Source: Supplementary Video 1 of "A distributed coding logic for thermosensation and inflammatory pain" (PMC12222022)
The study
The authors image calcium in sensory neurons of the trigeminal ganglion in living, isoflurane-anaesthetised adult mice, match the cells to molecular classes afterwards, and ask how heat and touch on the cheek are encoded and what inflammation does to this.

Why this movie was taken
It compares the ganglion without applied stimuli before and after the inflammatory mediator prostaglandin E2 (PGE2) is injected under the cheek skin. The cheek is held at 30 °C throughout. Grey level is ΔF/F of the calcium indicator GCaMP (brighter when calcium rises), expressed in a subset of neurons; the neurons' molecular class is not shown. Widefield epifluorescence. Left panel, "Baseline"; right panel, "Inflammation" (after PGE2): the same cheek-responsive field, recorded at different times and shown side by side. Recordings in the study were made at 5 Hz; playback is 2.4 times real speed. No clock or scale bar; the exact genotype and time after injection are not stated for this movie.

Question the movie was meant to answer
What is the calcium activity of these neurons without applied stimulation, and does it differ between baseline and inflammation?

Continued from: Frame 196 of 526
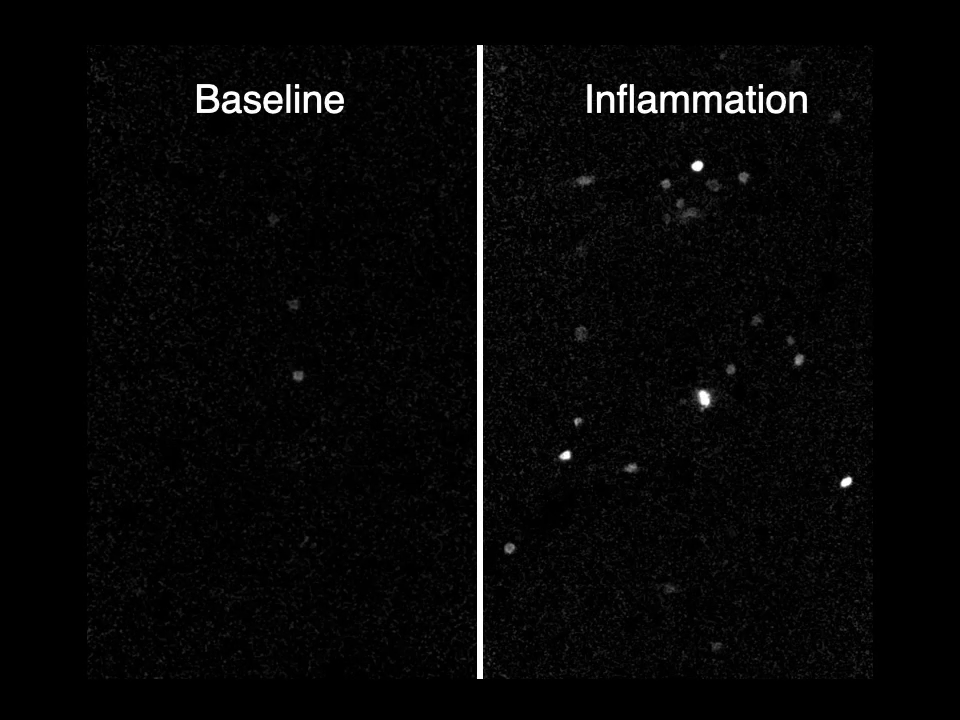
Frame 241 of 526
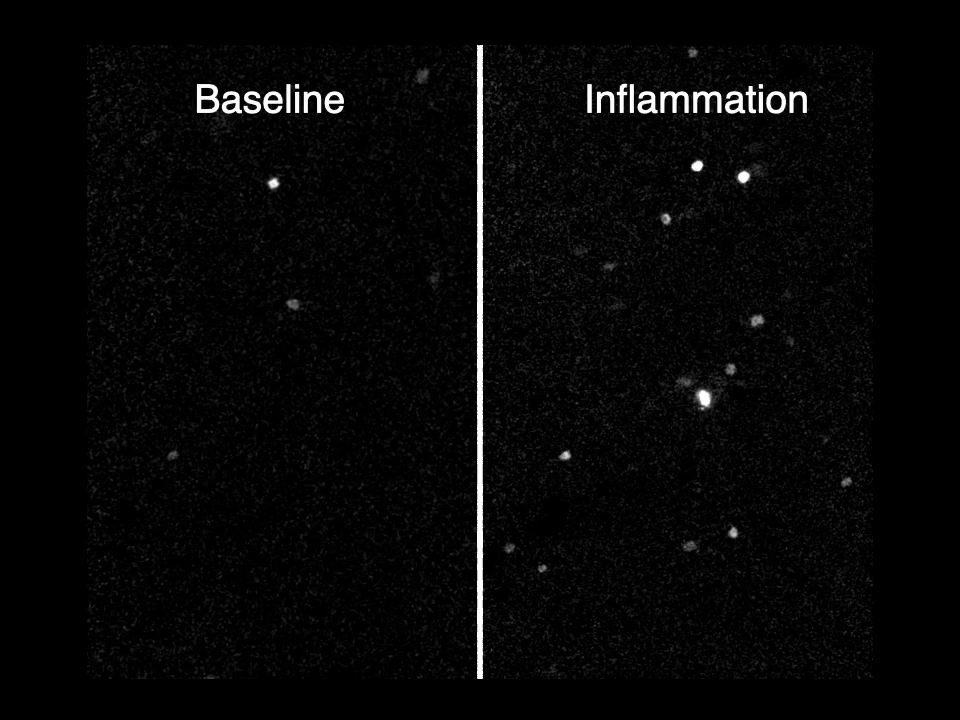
PGE2-treated neurons keep firing while the baseline population stays close to silent for about three seconds. After PGE2, the upper and mid-field neurons hold calcium high throughout, but the field-edge neuron declines gradually, so its prolonged firing has probably slowed or ended. Others replace it: an elongated silent neuron lights, builds in a second step and clears its calcium over about two seconds, while a neuron beside the upper one loses its weak signal, then fires strongly and reaches a high level, as repeated bursts would produce. A small cell near the mid-field neuron also rises twice.

At baseline, only faint transients appear until the end, when one neuron turns bright and several weak ones join almost together, by chance or through a shared trigger. The stepwise-climbing neuron still has no baseline signal at its position, so recruitment of an otherwise quiet neuron remains plausible, although the baseline lull makes silence here weak evidence. The bright baseline neuron matches a cell only briefly and modestly active after PGE2 in this interval, so single bursts vary in both directions.

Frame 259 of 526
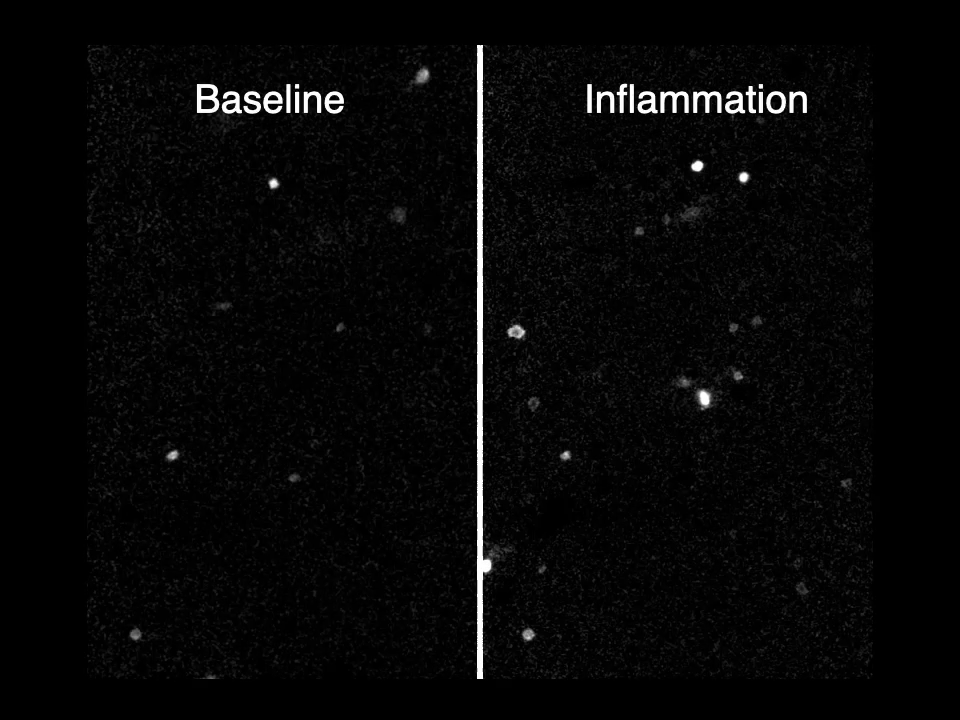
Baseline neurons recover from their lull, while PGE2-treated neurons turn over around a core of steady firing. The upper baseline neuron holds calcium high throughout, so prolonged, intense firing does not require PGE2; its inflamed match is not bright here. A lower baseline cell lights, fades and fires again, and several others then join at different times.

After PGE2, the upper pair and the mid-field neuron stay bright as previously weaker cells clear their calcium. A silent edge neuron fires and becomes intense within about a second, then stays high. Two larger, ring-shaped neurons light in succession, the second climbing as the first fades, and a small cell fires as its close neighbour dims, again favouring independent spike initiation.

The lower cell that bursts twice at baseline also fires after PGE2, and another matched neuron reaches similar levels in both states. These shared cells look little changed; the PGE2 ganglion differs mainly in having more strongly active neurons at once, consistent with sensitisation of selected endings.

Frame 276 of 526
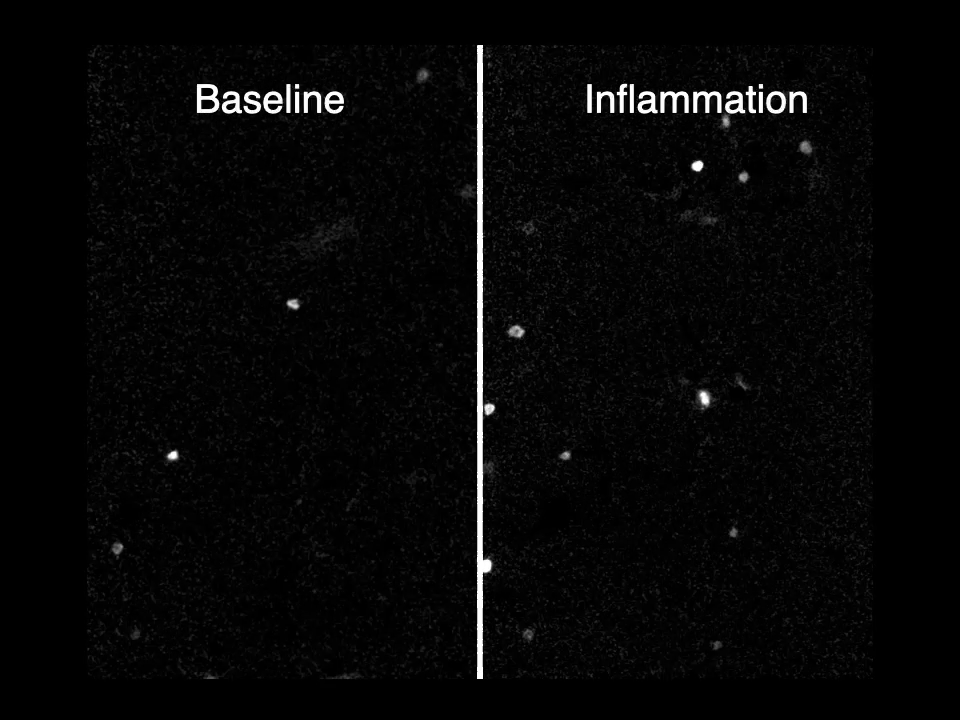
PGE2-treated neurons keep a core of prolonged firing while short bursts pass among other cells. The upper, mid-field and lower-edge neurons hold calcium high, but the upper neuron's neighbour declines on its own, again showing independent firing. The ring-shaped cell climbs further, then falls, as expected when a burst ends. A silent neuron near the top flares abruptly and loses about half its signal within a second. A thin streak precedes its peak, possibly its neurite, where calcium rises faster than in a soma, although the streak's changing course leaves this uncertain. Another edge neuron rises weakly, lingers, then jumps, probably as its spikes come faster.

At baseline, the upper neuron I called prolonged fades out, so it too fired a long burst. One silent cell climbs steadily, and another appears last.

The lower neuron active in both states now strengthens at baseline but weakens after PGE2, so boosting is not uniform. PGE2's bright core neurons still have no bright baseline matches here, which fits selective sensitisation.

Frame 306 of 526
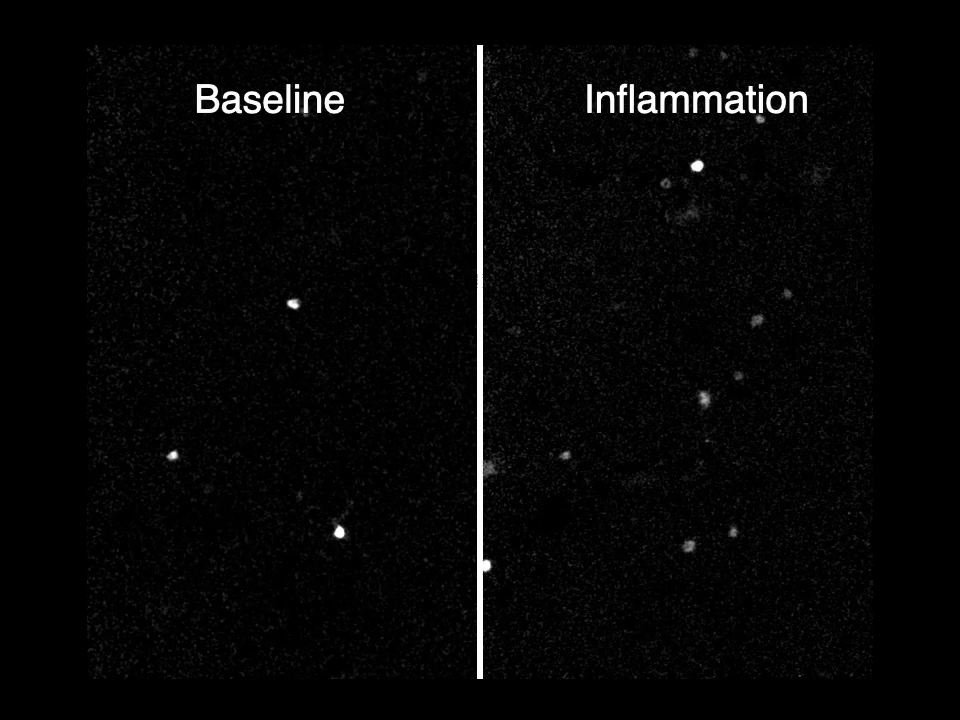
Baseline neurons now fire as strongly as PGE2-treated ones, though in fewer cells. One mid-field baseline neuron loses about half its calcium signal, then fires again to a higher level and holds it, while a silent lower cell lights and climbs to become intense. A thin line beside that cell appears as it brightens, probably its own calcium-filled axon. A third stays bright throughout.

After PGE2, the upper and lower-edge neurons remain intense, but the mid-field neuron gradually dims, so its steady firing was probably a very long burst. The edge neuron that had jumped clears its calcium, and the ring-shaped cell refires before fading. Brief, mostly weak bursts pass among other cells.

The newly intense baseline cell matches a neuron that fires one short, fairly strong burst after PGE2, the persistently bright one matches a cell that fires on but dims, and the mid-field one has no active match. This is further evidence against uniform boosting. By the end three baseline neurons are intense against two after PGE2, so the most intense cells no longer separate the states. What remains is wider participation, about nine moderately or strongly active cells against three, and two sustained neurons without bright baseline matches.

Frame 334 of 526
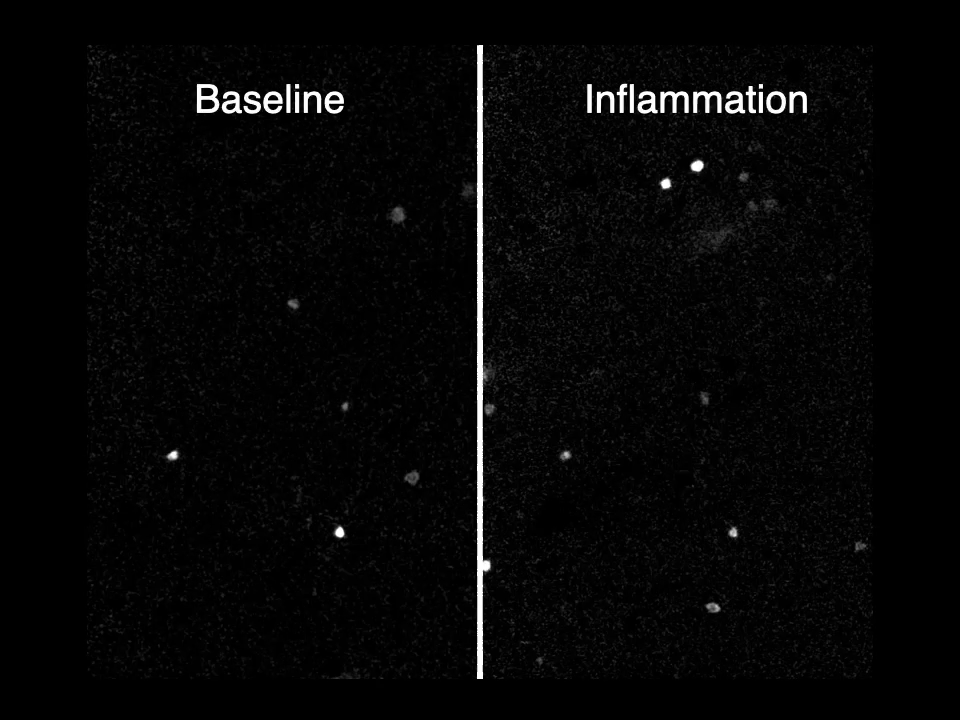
PGE2-treated neurons maintain intense firing in the upper and lower-edge cells while short bursts pass among others. The upper neuron's weak neighbour becomes intense within about half a second, dips and recovers, as expected if it fires repeatedly before its calcium clears; the upper cell never falters, so the two fire independently. Two larger ring-shaped cells rise almost together, peak and fade within about two seconds, which chance or a shared trigger could explain. As they fade, cells at the edge, near the upper pair and low in the field light in staggered order, while the mid-field neuron keeps dimming.

At baseline, the mid-field neuron holds its plateau, then clears calcium, but the other two bright cells stay lit and several short bursts appear, one of them strong. The brighter of these two matches a PGE2 neuron that nearly goes silent, then refires to a lower level: the same cell fires long at baseline but in bursts after PGE2. Wider participation persists, with sustained firing in different cells, consistent with selective sensitisation but not excluding spontaneous variation.

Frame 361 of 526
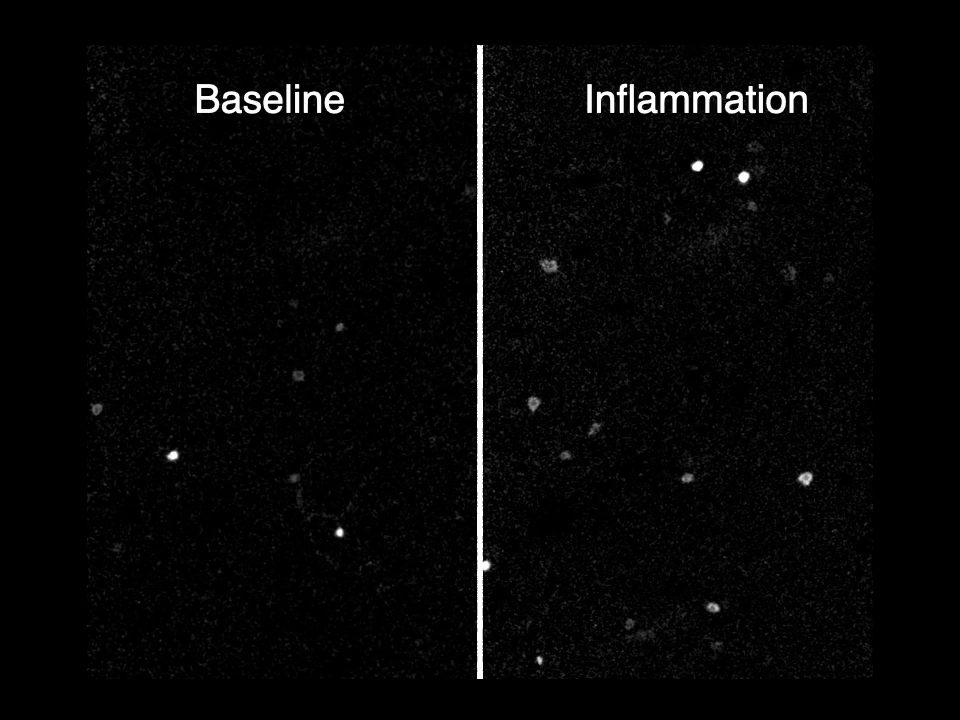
PGE2-treated neurons pass through a short lull in mid-field, then at least seven light within about a second, several of them large and ring-shaped. Two widely separated large cells rise together, fade, and rise together again a second later. A shared input, perhaps slight skin movement reaching mechanosensitive endings, could do this, but with so many cells bursting, chance pairing is as likely; satellite-glia coupling fits less well at that distance. The upper neuron stays intense while one neighbour clears its calcium and a second, fading from an earlier burst, climbs in two jumps close to the pair's rises until it is equally bright, as expected when it fires again before calcium clears.

At baseline, the two intense neurons persist, the lower one slowly dimming, while several others fire short bursts in turn. Fine curved processes beside the lower one, probably its calcium-filled axon, remain visible. Both cells' matches weaken after PGE2, one disappearing, so prolonged firing still sits in different cells. One neuron that only fades weakly at baseline joins the late PGE2 burst slightly more strongly. Sensitisation remains plausible for some cells, but not as a uniform gain.

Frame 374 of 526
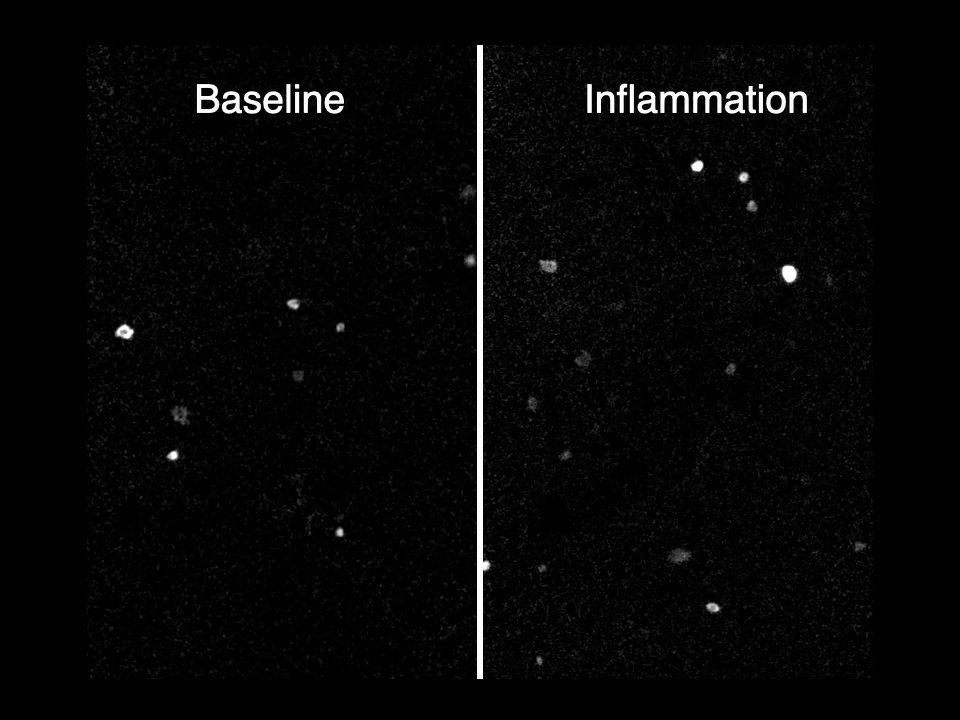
PGE2-treated neurons clear the burst of near-simultaneous firing, and most then fire on separate schedules. One larger neuron, barely active before, climbs to the strongest level within about a second and holds it; its ring fills in as the signal saturates, so any later spike-rate changes are hidden. Another large cell dims, refires and sags, while other large cells that had been bright keep clearing calcium. This divergence means any shared input was brief. Smaller cells then join in turn, as one of the intense upper neurons weakens.

At baseline, firing also picks up: a mid-field cell brightens quickly and a silent ring-shaped neuron climbs in steps until it is intense, followed by two weaker cells. The two long-firing neurons stay lit but dim somewhat, particularly the lower one.

Neither newly intense cell is bright in the other condition during this second. The ring-shaped baseline cell, however, matches the neuron that fired intensely after PGE2 around frame 267, so it is excitable in both states. The larger PGE2 neuron has given no baseline signal, and the mid-field baseline cell none after PGE2. Recruitment by a sensitised ending could explain the first, but the second shows that spontaneous variation also changes which cells fire.

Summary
Trigeminal sensory neurons fire when their endings in the cheek reach threshold. Spikes invading the soma raise calcium, so GCaMP in the ganglion reports activity that probably begins in skin. Each 5 Hz image is shown for two or three movie frames (0.08 s per movie frame), so the movie holds about 30 s of each condition; from frame 376 it replays its opening. Firing was irregular in both conditions, mostly bursts with steep onsets and clearance over about a second.

At baseline, about ten neurons were lit at the start. Activity thinned around 8 s and nearly stopped from about 13 to 19 s. Two neurons then fired intensely for long periods from about 20 and 23 s, and a ring-shaped cell joined at 30 s.

After PGE2, a dense group of bursts came near 4 s, a lull in strong firing by 6.5 s, then prolonged firing in a few cells with short bursts passing among others. The upper neuron stayed intense from 13 s to the end.

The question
The movie answers partly. Baseline is not silent: without applied stimuli, a changing minority of neurons is active, sometimes strongly (frames 1, 66, 276, 374).

After PGE2 more neurons are lit at once in practically every recorded image, on average about 16 against 5, and never fewer than about 7, while baseline sometimes reaches none. Over 30 s about 100 cells were active against 50. The gap survives doubling the detection level on the PGE2 side. Most of the cells clearly active in both states (23 of 25) were active for longer after PGE2, though burst strength did not rise uniformly.

This fits increased ongoing activity through sensitised endings. In separate videos an awake mouse given PGE2 in the cheek sat hunched and almost still, unlike one given PBS, which agrees with ongoing pain. However, one field, sequential recordings, no vehicle imaging and possible differences in ΔF/F scaling mean PGE2 is not proven as the cause.

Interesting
1. The upper PGE2 neuron fired for 17 s with no baseline signal. PGE2 lowers the TRPV1 threshold from about 41 to 31 °C in expressing cells (PMC1074353), close to the 30 °C cheek, so a heat-sensitive ending may have been brought to firing. The sustained signal is solid; the mechanism is a guess. Test: cool and warm the cheek, block EP receptors, and silence the nerve with lidocaine, which stops spontaneous calcium transients in inflamed mice (PMC11017743); then identify the cell's class.

2. Strong firing moves between cells in both directions. A mid-field neuron intense after PGE2 at frame 181 is intense at baseline in frames 276 and 374, and the ring-shaped cell fires strongly in both. Yet three of the six longest-firing baseline neurons gave no signal after PGE2. I am confident of the matches. Slow spontaneous bouts, or loss of some tonic firing after PGE2, could explain this. Test: record for many minutes with vehicle controls and compare cell overlap with chance.

3. Population synchrony did not exceed chance in either condition, so the two distant neurons that rose together twice after PGE2 (frames 334–361) need no shared trigger. This supports independent initiation at separate endings, though weak coupling could be missed in 30 s. Test: longer recordings with breathing and cheek movement tracked.

